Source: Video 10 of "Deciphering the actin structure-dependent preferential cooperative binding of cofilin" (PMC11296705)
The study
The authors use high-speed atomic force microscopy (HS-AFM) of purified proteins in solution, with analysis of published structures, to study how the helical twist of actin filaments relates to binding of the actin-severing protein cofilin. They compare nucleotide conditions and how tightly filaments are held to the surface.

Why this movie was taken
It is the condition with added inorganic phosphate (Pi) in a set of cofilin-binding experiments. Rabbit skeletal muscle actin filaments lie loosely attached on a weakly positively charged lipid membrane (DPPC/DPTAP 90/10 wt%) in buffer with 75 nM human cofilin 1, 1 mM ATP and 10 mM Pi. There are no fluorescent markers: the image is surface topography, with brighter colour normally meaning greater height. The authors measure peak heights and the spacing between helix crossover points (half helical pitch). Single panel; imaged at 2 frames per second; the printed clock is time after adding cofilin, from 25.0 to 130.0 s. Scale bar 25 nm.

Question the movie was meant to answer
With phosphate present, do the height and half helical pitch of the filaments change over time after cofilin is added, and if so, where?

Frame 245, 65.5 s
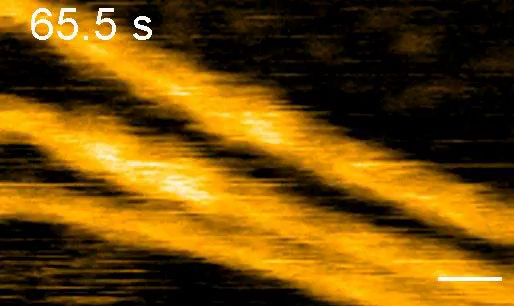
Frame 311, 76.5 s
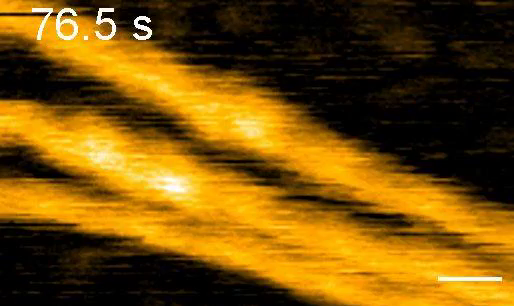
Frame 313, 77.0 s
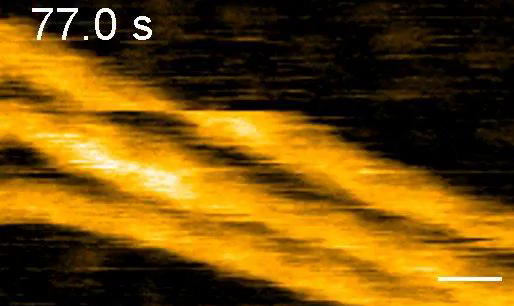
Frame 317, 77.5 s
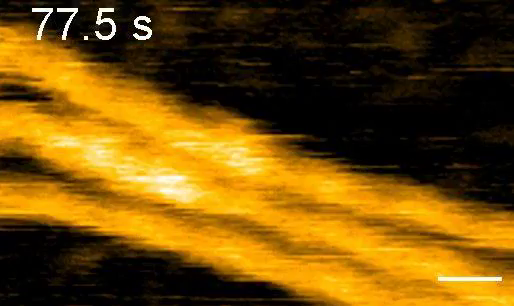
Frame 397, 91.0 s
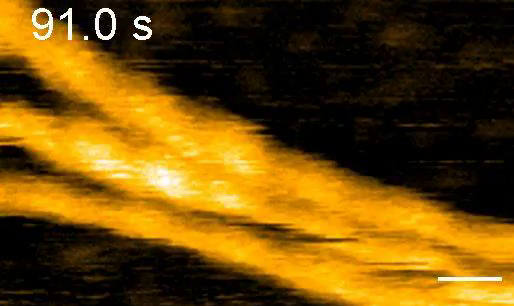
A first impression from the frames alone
The bare half helix ahead of the cluster is short before it becomes tall, and cofilin later seems to fill that same half helix. Seen and measured in the notes: during the stall the half helix beyond the second crest reads about 28-30 nm, against about 38 nm earlier, while its far crest keeps normal height. The third crest rises there at 84-86 s. A similar shortening (about 35 to 32 nm) precedes the fifth crest, and a milder one (37 to 33-34 nm) precedes the second. It is not detectable before the fourth. Established: a shortened bare half helix on the pointed-end side of cofilin clusters is reported in static or averaged form (PMC4337605). Inference: here one site is followed from overtwisted and bare to tall, so overtwist may prepare a site yet be insufficient, since nearly 40 s passed. What then gates binding (phosphate release, a chance first cofilin, surface contact) is not explained.

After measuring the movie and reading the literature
Actin sometimes tightens its twist before cofilin fills
Next to a patch of the actin-cutting protein cofilin, one uncovered turn of the filament stayed shortened for about 35 seconds before cofilin covered it, but only two of four such advances on this filament were clearly preceded by shortening, and the authors already plot this filament's traces.

Untested first: no marker shows where cofilin sits or which way the filament points, and nothing was perturbed. Only an order of events can be judged here, on one filament.

Actin is a two-stranded rope whose crossovers appear in AFM as evenly spaced crests. Cofilin-coated crests are taller and about a quarter closer. The first reader saw that the bare half helix ahead of a cofilin patch was short long before it became tall.

For the main site this is real. After the second crest became tall at about 46 s, the bare half helix beyond it measured mostly 31-35 nm, while its far crest kept bare height until about 78 s and became tall at about 86 s. On the fully bare lower filament, 0 of 53 spacings were 34 nm or less; the median was 40.75 nm. A simulation showed that the tall crest's flank does not create the shortening. The spacing is a little longer than the reader's 28-30 nm in my calibration.

The wider claim is weaker. I measured all four advances, and only two (into the third and fifth crests) clearly followed shortening at bare height. Before the second crest the half helix had returned to about 39 nm; before the fourth it was about 40-50 nm, with shortening only as height began to rise. Waits were about 12, 38, 15 and 15 s, longest at the short site. So in this small sample shortness does not predict quick filling. Also against a simple overtwist, the distance over two half helices did not shrink, though tracing error may explain that. Video 6 shows short-before-full-height, but at intermediate height, as partial filling would.

Spreading supertwist remains the best account of the shortening; sparse unseen cofilin is the main rival. That shortening causes binding, and any role of phosphate, are inferences.

None of this is new in kind. Figure 8D of the source paper plots this same filament, including the long delay and the exception before the fourth crest. Figure 7, Table 6 and Figure 9 state and quantify shortening before filling, and Figures 5 and 6 show the one-sided short half helix. The authors' 2015 paper, PMC4337605, already followed single sites from short to tall with 20-30 s delays and included phosphate, so the reader's view of it as static or averaged is wrong.

What is left is a footnote: a 35 s wait, and two of four advances without prior shortening, which the text does not discuss. Waiting times for short and normal neighbours on many filaments, at several cofilin and phosphate concentrations, would decide whether it matters.

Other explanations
1. Sparse cofilin already in the short half helix, too little to see. For: Video 6 passes through intermediate height; the 2015 paper describes intermediate crests. Against: bare height for 30 s here; sparse cofilin did not detectably change pitch in 2015. About 0.2; cannot be excluded.
2. Peak-position artefact from the tall flank. For: shallow crest, unstable raw peak. Against: simulation, and crest 1 and crest 3 read 37-50 nm beside tall crests with the same method. About 0.05.
3. Random twist fluctuation or surface pinning. For: unchanged two-half-helix distance; crest 1's neighbour went 34 to 39 nm without filling. Against: lasts over 30 s, and 0 of 53 control spacings are this short. About 0.15.
4. Shortening and filling unrelated in timing (chance binding). For: waits of 12, 38, 15 and 15 s do not follow shortness. Against: n = 4, one filament; the paper's larger set reports the link. Open.
5. Phosphate release as the gate: not testable here; the paper has no data on it either.

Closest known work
PMC11296705 (source, opened): same filament, traces and reading. Left over: the long wait and the 2 of 4 exceptions are not discussed in the text. 
PMC4337605 (opened), nearest earlier paper: the same order followed over time at single sites, not only static or averaged. Fig. 4A: P2-P3 shortens to ~27 nm over 0-15 s before P2 rises; P1-P2 shortens at 30-40 s, P1 rises at ~60 s (20-30 s delay). Fig. 4C: +Pi, 900 nM cofilin. Differs in dose and exact delay. 
PMC7961102, PMC4740740, PMC5071871: abstracts only, not opened.

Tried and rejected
First kymograph script failed on scale-bar detection; rerun. Mean-across-filament profile too faint for bare crests; top six cross-section pixels used. Flank-bias simulation did not give shortening. The first report left the other advances unmeasured; measuring them confirmed the reader's fifth-crest shortening, confirmed none before the fourth, and did not support shortening just before the second. Video 9 was averaged, but its crowded filaments were not traced, so it counts as untested. Video 6 clock interpolated from frame numbers. Distal ~25 nm of the trace runs near the scale bar and was not used.

